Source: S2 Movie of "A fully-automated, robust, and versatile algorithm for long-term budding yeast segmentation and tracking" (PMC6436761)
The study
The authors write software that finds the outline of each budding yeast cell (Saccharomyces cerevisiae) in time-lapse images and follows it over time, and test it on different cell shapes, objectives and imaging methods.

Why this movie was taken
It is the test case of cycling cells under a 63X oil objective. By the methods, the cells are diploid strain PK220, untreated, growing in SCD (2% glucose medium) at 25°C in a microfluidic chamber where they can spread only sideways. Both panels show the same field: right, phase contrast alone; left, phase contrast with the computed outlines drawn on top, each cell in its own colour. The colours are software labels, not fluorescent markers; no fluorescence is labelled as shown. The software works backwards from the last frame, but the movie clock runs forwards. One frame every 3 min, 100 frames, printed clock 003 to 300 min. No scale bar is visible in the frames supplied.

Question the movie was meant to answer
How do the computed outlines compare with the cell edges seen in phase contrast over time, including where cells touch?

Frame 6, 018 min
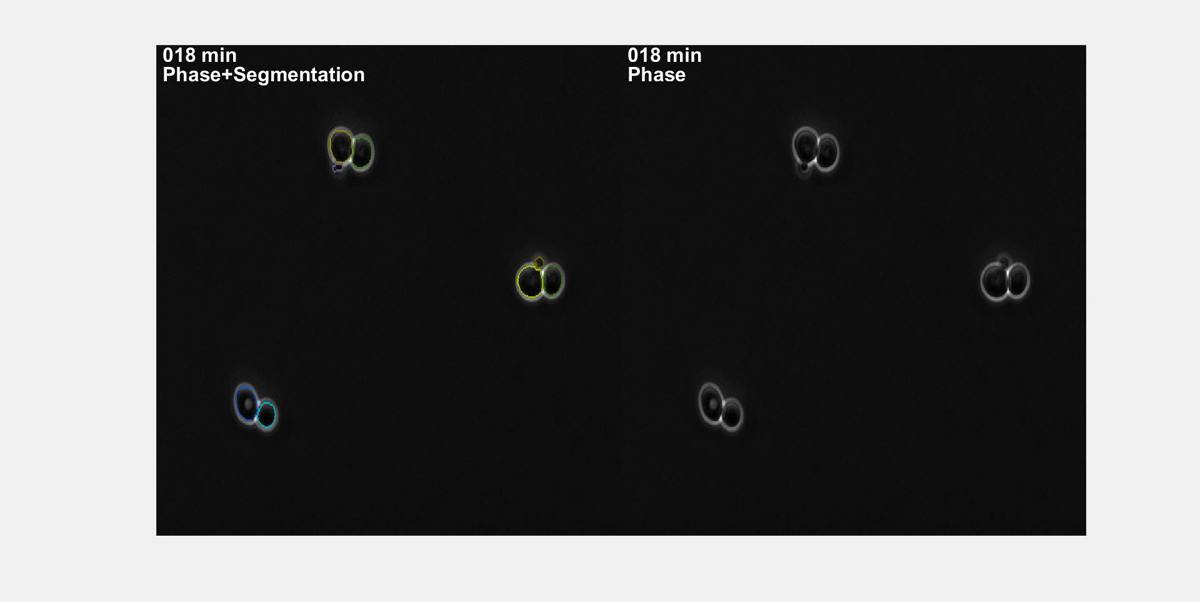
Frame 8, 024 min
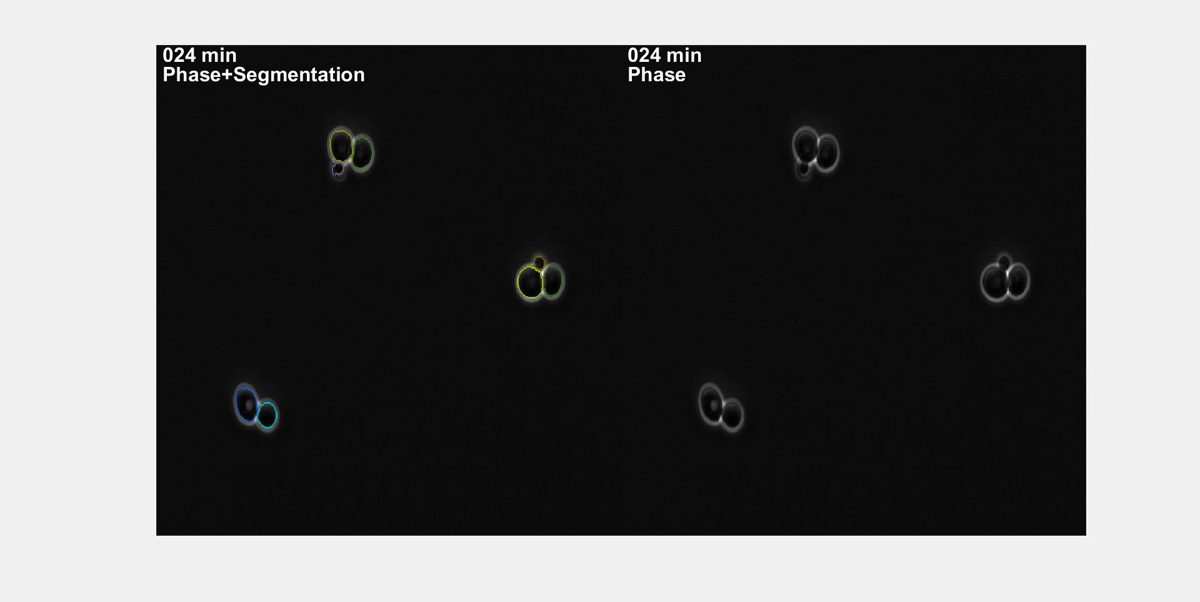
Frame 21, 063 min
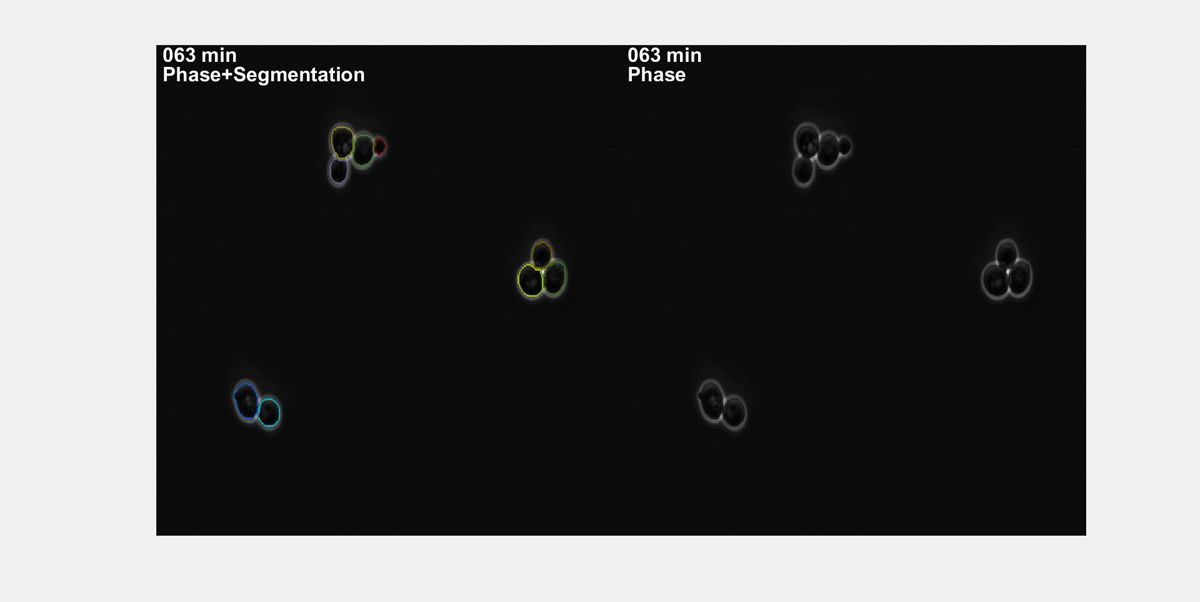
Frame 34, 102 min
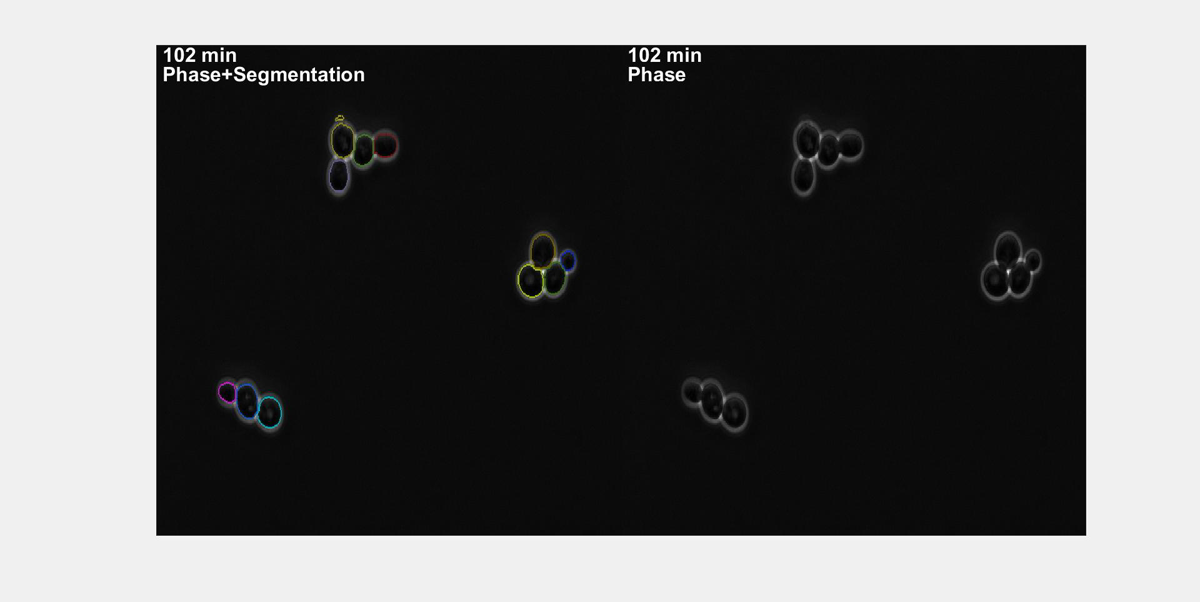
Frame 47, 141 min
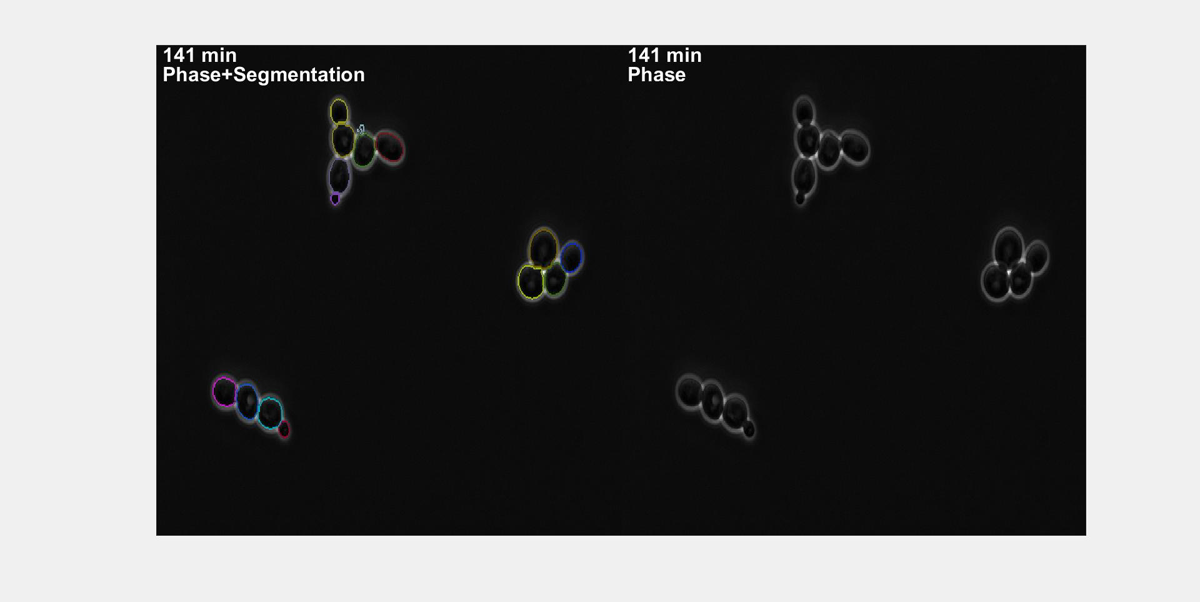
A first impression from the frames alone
Two founder relatives share one very slow cycle that ends with mother and daughter rebudding almost together. Seen: both right-hand founders take about 150-160 min between first and second buds. In each family the first bud becomes larger than the mother (about a third larger in one, about a tenth in the other), the mother's body swells by about a fifth to a quarter, and both partners then rebud within about 10 min, once with the daughter first. Established: a delayed division lets a bud keep growing beyond its usual size, and sister nuclei released together can then rebud nearly together. Inference: a shared delay before division explains the oversized daughters and the near-synchronous rebudding in one step. Timely division followed by two long G1 phases needs both partners to wait similarly despite already being large. That adjacent relatives share the delay suggests an inherited or common early disturbance. There are only two families and they are related, so this is not independent evidence.

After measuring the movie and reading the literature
Two touching yeast founders each cycle slowly once
Two touching yeast cells, out of six founders in one field, each took about 150-165 minutes between buds while the other four took about 87-114; their buds kept growing fast for longer than usual, which suggests but does not prove late division.

The decisive tests cannot be run here: the movie shows no nucleus, septin or Whi5, and one pair of founders cannot test whether relatives share cycle length. What follows separates timing, which is seen, from cause, which is inferred.

A yeast mother normally pauses her own growth while the bud grows, divides, then buds again before her daughter does. Two of six founders, both in the right-hand group, depart from this for one cycle. The left buds at about frame 3 and again at 58 (about 165 min), the right at 23 and 72 (about 147 min). The other four take about 87-114 min. The left family then returns to about 87 and 75 min; the right is not followed long enough. First daughters rebud about 6 min before and after their mothers. Mothers enlarge by 15-24%; daughters reach about 1.24 and 1.13 times their mothers. A control daughter reaches 1.03-1.11, so only one daughter is clearly oversized.

Where was the time lost? Five of five control buds grow fast, then slow 58-78 min after emergence (one trace doubtful). The two right buds slow only at about 127 and 94 min. From that break to the mother's next bud, the left takes about 38 min, within controls, but the right about 53 min, longer than all four controls. If the break marks division, delayed division is the main cause in the left family and only about half of the cause in the right.

One result goes against even that. The left mother's body starts swelling at 70-75 min, at a near-normal lag, an hour before her bud's growth slows. Read as division, this favours timely division followed by a long wait. The two markers disagree in both right families, and neck appearance did not settle it.

Near-synchronous rebudding is ordinary: in the 40X movie two of four pairs timed rebud within about 3 min after cycles of about 96 min. None of five founder intervals there was slow. The bright-field movie was only partly readable.

A shared origin is weakly supported: relatedness is assumed from contact, and the delays began an hour apart. Chance and local conditions remain open; a field-wide disturbance is unlikely, because another founder budding at the same time cycled normally.

The source passages, Figs 4, 6 and 10 and the S1 Text contain no cycle-length or lineage analysis; other figures were not opened. Published work already describes variable G2/M with bud-size control and fast rebudding of large daughters. What is left is a single example of a known kind.

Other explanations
1. Timely division, then long G1 in both partners. For: RL swelling starts at a near-normal lag; RR takes about 53 min from break to rebud, longer than 4 of 4 controls. Against: neither right bud (0 of 2) shows a growth break at 58-78 min, where 5 of 5 control buds do. About 0.35 as main cause in RL; likely about half of RR's excess.
2. Chance: two independent slow cycles. For: one field, 2 of 6 founders, bud emergence 60 min apart. Against: both slow founders are neighbours. About 0.45 for the coincidence; not testable with one pair.
3. Local environment or handling at that position. For: adjacent cells; RL and RD1 recover. Against: T1 budded at the same clock time elsewhere in the field and cycled in about 90 min, so it is not field-wide. About 0.25 for a local effect; untested.
4. Artefact (labels, focus, overlap). Against: buds are visible in raw phase and both area methods agree on the main traces. Under 0.05 for cycle length; area ratios carry errors of about 5%, more where noted.
5. Near-synchronous rebudding is ordinary: in S1, 2 of 4 pairs timed rebud within about 3 min after cycles of about 96 min, one daughter-first (the others about 12-15 and 30 min). Synchrony is therefore not evidence of a delay.

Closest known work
Nearest opened: PMC6085122 (passages): histone-based timing in thousands of wild-type cycles, bud-size control in G2/M before anaphase, and hydroxyurea lengthening S and doubling G2/M. Same: budded phases vary and can be prolonged. Differs: the passages read describe no pair of touching cells sharing one long cycle.
PMC6303054 (passages): bud-duration timer averaging 95 min in giant-cell experiments; daughters born smaller than mothers; oversized daughters grow little in G1 and bud rapidly. Same: large daughters bud soon. Differs: RD1 exceeds its mother by its growth break, if that break is division. RD2's 93-95 min is about this published average, in another strain and setting.
PMC2756959 (abstract only): smaller daughters have longer G1. PMC7876276 (abstract only): morphogenesis checkpoint delays mitosis; untested here. PMC8248971 (abstract only): noise in asymmetric division. Searches for inherited division times found no direct match.
Left as new: only the single example, two touching founders slow in one cycle with one clearly oversized daughter.

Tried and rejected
Filled coloured outlines lost cells and depended on threshold; a radial trace without a hue constraint jumped to neighbours (RD1 above 1000 px) and was replaced by the hue-weighted plus phase-edge traces, which still fail in places (TT after about 225 min, B1 outline, RR phase dip, RD1 after about 245 min). TD1 could not be tracked. Neck appearance was tried as a cytokinesis marker: the line at the bud base is present throughout, so it does not time division. Mother-swelling onset was tried as a division marker: lag 42-47 (T1), 57-60 (T2), 53-62 (B2), 33-60 (B1, noisy), 62-66 (RL), 112-114 (RR); it counts against a budded delay in RL and is not proof either way. A check and a check used a wrong crop. S10 lower founders could not be followed. Not run: correlation of cycle length among relatives (only one pair here) and any nuclear, septin or Whi5 test (no such channel).

